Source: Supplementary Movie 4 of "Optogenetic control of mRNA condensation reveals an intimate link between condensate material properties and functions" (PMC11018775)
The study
The authors use blue light to make synthetic protein condensates form inside living cells and recruit chosen mRNAs, and ask how this affects the mRNAs. The protein, optoMCP-FUS, joins a light-sensitive module (Cry2), mCherry, a self-associating part of FUS, and a coat protein that binds MBS loops placed in the target mRNA.

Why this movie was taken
It is part of the live imaging of single mRNAs next to condensates. The cell is an immortalised mouse embryonic fibroblast whose own c-Fos gene carries 12 MBS-PBS repeats in its 3′UTR. mRNA is seen through stdPCP-stdGFP, which binds the PBS loops; condensates are seen through mCherry. The overlay is probably green for mRNA and magenta for condensate, as in the paper's other images, but the caption does not state the colours. One small cropped field, widefield, imaged and activated every 50 ms after 30 s of blue light; printed clock 0 to 11 s. Frames are walking-averaged, bleach-corrected and drift-corrected. Scale bar 2 µm.

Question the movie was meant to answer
How do an individual target mRNA and a condensate move relative to each other over several seconds?

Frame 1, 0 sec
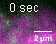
A fibroblast here carries c-Fos mRNAs that can be seen and also captured. c-Fos is an immediate-early gene whose transcripts are known to be short-lived. In this cell line, each tagged 3′UTR has PBS loops that gather stdPCP-stdGFP into a visible spot, and MBS loops that the coat protein of optoMCP-FUS can grip. Blue light makes Cry2 oligomerise, and the self-associating FUS segment then helps these clusters grow into condensates. Because each mRNA offers several MBS loops, it could hold a condensate through many weak or reversible contacts. The movie tests whether the two move independently, meet briefly or travel together.

After 30 s of activation, one compact GFP spot about 0.3 µm across, consistent with a single mRNA blurred to the optical limit, lies near what is probably the thin cell margin, where mCherry fades out. No distinct mCherry focus coincides with it. Most optoMCP-FUS nearby still looks dispersed, and the stronger signal deeper in the cell could be thicker cytoplasm or out-of-focus condensates. The mRNA therefore shows no resolvable condensate partner yet, although a few bound optoMCP-FUS molecules, or a small cluster, would be hidden within this noisy, diffuse pool.

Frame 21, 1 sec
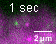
The c-Fos mRNA is still moving independently of any visible condensate. The GFP spot first travels about 0.9 µm along the cell margin in roughly 0.3 s, smearing through intermediate positions, then stays within about 0.2 µm for the rest of the second. This step is unusually fast: Egr1 mRNA carrying a similar tag in fibroblasts diffuses on average at about 0.1 µm²/s (PMC13197786), which would typically carry it only about 0.35 µm in that time. The mRNA may have been briefly very mobile or carried by a motor, or a second mRNA may have replaced the first; one step cannot separate these. The slowdown happens without a resolved mCherry partner, so it may be chance, crowding or a cytoskeletal contact.

optoMCP-FUS now shows a small condensate about 1.2 µm ahead of the mRNA, wavering by 0.3–0.4 µm. It may have grown or risen into focus, since a faint hint was already there at 0 sec. Deeper in the cell, a brighter focus persists, so that signal is at least partly condensate. The mRNA has come nearer to the small condensate but has not touched it.

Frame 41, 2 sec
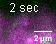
The c-Fos mRNA is now confined rather than roaming. For another second its GFP spot stays within roughly 0.3 µm, although a particle diffusing as freely as the earlier 0.9 µm step implied would probably have wandered a micrometre or more. Chance alone is therefore a weaker explanation for the slowdown, provided this is the same molecule. The mRNA may be caught in the cytoskeletal mesh, held at a membrane or slowed by translating ribosomes. An optoMCP-FUS cluster too small to resolve could also anchor it, but no mCherry focus overlaps it.

The GFP spot dims, recovers and is faint again at 2 sec. The mRNA is probably bobbing through the focal plane or blurring as it moves, rather than being degraded.

The small condensate also jitters by only about 0.2 µm, leaving a gap of 1.1–1.3 µm. This steady spacing needs no link between them: two slow neighbours would keep it too. No capture has occurred.

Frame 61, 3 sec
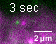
The c-Fos mRNA and the small optoMCP-FUS condensate draw closer and nearly meet, but are still separate. The gap falls from about 1.3 to 0.75 µm, mostly because the mRNA hops roughly 0.4 µm in about 0.2 s and then lingers, while the condensate also drifts about 0.2 µm toward it. For about 0.1 s near the end the mRNA comes within roughly 0.55 µm, so that the blurred signals almost touch, before it is seen again at 0.7 µm. The earlier confinement was therefore loose or temporary, as when an mRNA moves between pockets of the cytoskeletal mesh or briefly lets go of a contact.

The condensate's mCherry strengthens markedly and then weakens within the second, so it is probably moving through focus rather than growing and dissolving. GFP nearly vanishes just after the near approach, while mCherry is still strong, then returns as mCherry falls. That mismatch argues against a rigid pair, and the quick withdrawal argues against capture. Chance diffusion explains this approach without attraction, but it brings the MBS loops closer to a possible first contact.

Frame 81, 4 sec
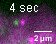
The c-Fos mRNA makes its closest approach so far to the optoMCP-FUS condensate and then backs off, so any contact was too brief or weak to hold it. The mRNA swings away until the gap is about 0.95 µm, comes back within about 0.35 s, and stays about 0.5 µm centre to centre for at least 0.15 s, with the two blurred spots touching. It then retreats to about 0.7 µm within 0.2 s and remains there at 4 sec. The mRNA does most of the moving, while the condensate drifts by less than 0.2 µm.

At this resolution, touching blur could be a glancing encounter of a few MBS loops with coat protein at the condensate's edge, or no molecular contact at all. Staying within a micrometre fits either a shared cytoplasmic pocket or a loose tether. Both signals are strong at closest approach, so the earlier GFP–mCherry mismatch was probably independent focal movement and does little to separate these two possibilities.

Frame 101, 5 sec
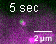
The c-Fos mRNA has now reached the optoMCP-FUS condensate, the closest contact yet, though whether it is captured remains open. It first drifts back to about 0.9 µm. Within the next half second the GFP spot smears into a streak nearly 0.8 µm long, reappears about 0.45 µm from the condensate, then swings round to its margin-facing side. There the two signals overlap, with centres 0.2–0.35 µm apart. The condensate moves less than about 0.2 µm, so the mRNA again does nearly all the travelling. Such a quick, irregular path suits diffusive release from the earlier pocket better than pulling by the condensate.

At this spacing, MBS loops could plausibly bind coat protein on the condensate's surface. The persistent offset suggests the mRNA sits at the edge rather than mixing into the interior, although a small colour-alignment error or depth difference could contribute. Overlap has lasted only a fraction of a second, so a passing encounter remains possible; capture would require the pair to keep moving together.

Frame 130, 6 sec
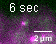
The c-Fos mRNA now lingers at the optoMCP-FUS condensate, circling it rather than locking in place. From the margin-facing side, the GFP spot crosses the condensate's signal, nearly coinciding with it, then emerges on the inward side and swings about halfway round again. Centres are mostly 0.3–0.4 µm apart, briefly about 0.5 µm, while the condensate wavers by only about 0.1 µm. Because the offset keeps changing direction, a fixed colour misalignment cannot explain it.

A freely diffusing mRNA would probably have left by now, so reversible attachment is more plausible than at 5 sec. Some MBS loops could release while others hold or rebind, letting the mRNA roam over the surface; a condensate turning with an mRNA attached could look similar. The crossing may be passage above or below rather than entry into the interior. A shared cytoplasmic pocket remains possible, since this mRNA was confined before contact, and the nearly stationary condensate has not yet tested whether they travel together.

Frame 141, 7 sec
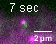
The c-Fos mRNA stays with the optoMCP-FUS condensate but swings farther out by the end, so any attachment is loose. Over roughly half a second, the GFP spot shifts from beside the condensate to near-coincidence within about 0.1 s. It then fades, returns on the inward side about 0.3 µm away, and moves out to about 0.4–0.45 µm. The overlap is again too brief to indicate stable entry, and the fading probably reflects the mRNA leaving focus or blurring with motion.

This second return strengthens the case for repeated MBS–coat protein contacts, letting the mRNA explore the surface without leaving. However, the final spacing is near the limit for a compact mRNA touching a small condensate, so it may be hanging on an extended segment or have briefly let go. The condensate shifts only about 0.1 µm, toward the margin, as the mRNA swings inward. They are not moving as a rigid unit, and a shared cytoplasmic pocket remains possible.

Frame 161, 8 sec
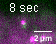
The c-Fos mRNA leaves the optoMCP-FUS condensate and returns within the second, so its hold is reversible at best. After briefly overlapping the condensate at about 0.2 µm and fading, the GFP spot reappears about 0.4 µm away, then jumps inward to 0.7–0.75 µm within about 0.1 s, where a dark gap separates the two signals. It remains apart for about 0.4 s, then returns within roughly 0.1 s, smeared against the condensate's inward edge. The condensate shifts by less than about 0.1 µm and is not dragged along.

This excursion is probably true detachment. The 7 sec idea of an extended segment now looks unlikely: the MBS loops lie in the same repeat array as the GFP-marked PBS loops, so a held array should keep GFP close. Surroundings that confine the mRNA could return it for repeated contact, with brief MBS–coat protein binding prolonging each visit. An unseen flexible link, such as a dim strand of clusters, remains possible. The mRNA ends in renewed apparent contact, not demonstrated stable capture.

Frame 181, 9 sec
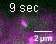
The c-Fos mRNA leaves the optoMCP-FUS condensate a second time and comes back again. From its smeared return, the GFP spot overlaps the condensate's inward edge at about 0.2–0.3 µm for roughly half a second, shifting sideways along the surface and dimming. It then moves inward to 0.45 µm and jumps to about 0.7 µm as a compact, bright spot with a clear gap. By 9 sec it is back within 0.4 µm, touching the edge. The condensate moves only about 0.1 µm.

This excursion reaches the same distance, and nearly the same place, as the one at 8 sec. Repeated travel between the condensate's edge and one inward site suggests that the mRNA alternates between two nearby resting places, or is kept in a small cytoplasmic pocket that includes both. Unlike at 6 sec, the mRNA samples only one side, without circling, which probably reflects a local barrier or short-lived contacts there. Repeated short trips over about four seconds make free diffusion unlikely, and fit brief MBS–coat protein rebinding, a flexible link, or confinement without binding.

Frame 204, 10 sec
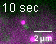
The c-Fos mRNA remains the optoMCP-FUS condensate's close neighbour but spends more than half of this second off its surface. The GFP spot first slides sideways along the edge, overlapping at about 0.3 µm, then moves inward and stays 0.5–0.7 µm away for roughly 0.7 s, with a gap opening at the farthest point. At 10 sec it touches the edge again, at about 0.3 µm, for only about 0.1 s, then ends as a faint streak centred near 0.55 µm. The condensate shifts only about 0.1 µm, toward the margin, and the mRNA does not follow.

This is the third long excursion toward the same inward side, and the contacts on either side of it are short. That weakens continuous MBS–coat protein binding at the surface and favours confinement beside the condensate or an unseen flexible link, with any binding intermittent. The final fading probably reflects motion or loss of focus; release or degradation cannot be inferred.

Deeper in the cell, another GFP spot appears briefly and vanishes, perhaps a second c-Fos mRNA crossing focus. Its short stay contrasts with this mRNA's roughly five seconds near the condensate.

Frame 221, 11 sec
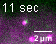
The c-Fos mRNA returns to the optoMCP-FUS condensate and stays at its edge through 11 sec. The GFP spot closes from the faint streak to about 0.2 µm within roughly 0.15 s, with strong overlap. It then works around the side to the margin-facing half, mostly at 0.2–0.35 µm and briefly almost coinciding, without a visible gap. The barrier proposed at 9 sec was therefore incomplete or temporary.

This renewed roaming strengthens the case for MBS–coat protein contacts that break and reform, after the weaker evidence at 10 sec. A flexible link or confining pocket could still contribute. The condensate drifts only about 0.15 µm along the margin, and late in the second the mRNA briefly moves the opposite way, so co-transport remains untested. A faint, spread-out GFP patch passes nearby and disperses, perhaps another mRNA moving fast or out of focus.

So far, this mRNA shows about six seconds of dynamic association, mostly at the condensate's edge, without demonstrated stable capture or mixing into its interior.

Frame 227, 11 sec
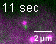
The c-Fos mRNA ends the movie still beside the optoMCP-FUS condensate but loosened from it. From the margin-facing side, the GFP spot dims and smears along one flank for about 0.1 s, then re-forms on the inward side, roughly 0.6 µm from where it started. It lingers there for about 0.15 s, 0.45–0.5 µm from the condensate's centre, with the blurred signals barely touching. The condensate moves less than 0.1 µm.

So fast a swing suits an mRNA briefly free, or held by very few MBS–coat protein contacts, better than one gripped at many sites. The faint flank signal suggests passage around the condensate, although frame averaging blurs the path. Its renewed pause on the familiar inward side again fits a confining pocket or flexible link, with intermittent binding. Stable capture and co-transport remain undemonstrated.

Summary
Blue light clusters optoMCP-FUS through Cry2 and FUS self-association, creating condensates whose coat protein can bind MBS loops on c-Fos mRNA. stdPCP-stdGFP on the neighbouring PBS loops marks the mRNA. At 0 sec, a single-mRNA-like GFP spot sits near the probable cell margin without a resolved condensate partner. It jumps about 0.9 µm, then becomes confined while a small condensate becomes visible 1.1–1.3 µm away. The gap narrows with brief approaches to about 0.55 µm before 3 sec and 0.5 µm before 4 sec. Overlap begins around 5 sec. For the remaining six seconds, the mRNA circles, touches and repeatedly leaves the condensate, usually within 0.2–0.5 µm but reaching about 0.7 µm on three excursions to the same inward side (7.5–8, 8.7–8.9 and 9.3–9.9 sec). The condensate shifts 0.2–0.3 µm per second at first and 0.1 µm or less after 6 sec. Reversible MBS–coat protein contacts may prolong these visits, although local confinement or an unseen flexible link could produce much of the pattern. At 11 sec the mRNA remains beside the condensate, about 0.5 µm from its centre.

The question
The movie answers this for one pair. Both partners close the gap, the mRNA moving more and the condensate drifting about 0.4 µm between 1 and 5 sec; afterwards the mRNA makes repeated excursions around a nearly stationary condensate. The mRNA does not slow down on contact: it moves at least as fast over 0.05–0.2 s as before, within a patch well under a micrometre across, while the condensate barely moves. The pair is therefore neither fully independent after 5 sec nor rigidly joined. The authors describe these as transient interactions. In their companion movie of a stable interaction, once an mRNA joins a condensate its centre stays within about 0.3 µm for seven seconds and the two tend to shift together, neither of which happens here. This movie does not establish molecular binding, stable capture, interior entry or co-transport, because the mRNA was confined before contact and the condensate barely travelled. Identity across fading is inferred.

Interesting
1. The small condensate's and the deeper one's mCherry roughly doubles between the first second and 7–9 sec, while diffuse mCherry falls. Continuing light may be recruiting dispersed optoMCP-FUS. Moderate confidence: opposite changes in foci and diffuse pool are not simply what brightness correction gives, but focus shift and residual bleaching could contribute, and the brightest pixels saturate the display, hiding any later growth. Measure uncorrected mCherry in z-stacks, with and without continued light.

2. The mRNA stays mostly at the condensate's edge. Its size, bound ribosomes or a dense condensate may hinder entry; in stress granules and P-bodies, about 80% of colocalised mRNAs also sat at the boundary (PMC10526803). Low to moderate confidence, because depth and colour alignment matter. Test with three-dimensional two-colour tracking, puromycin to release ribosomes, and softer condensates.

3. The mRNA slows before contact, around 1–2 sec, and later returns three times to one inward site. A cytoskeletal or membrane pocket may hold it independently of binding. Moderate confidence for confinement, low for its cause. Compare mRNAs lacking MBS but retaining PBS, label actin and endoplasmic reticulum, and disrupt actin.

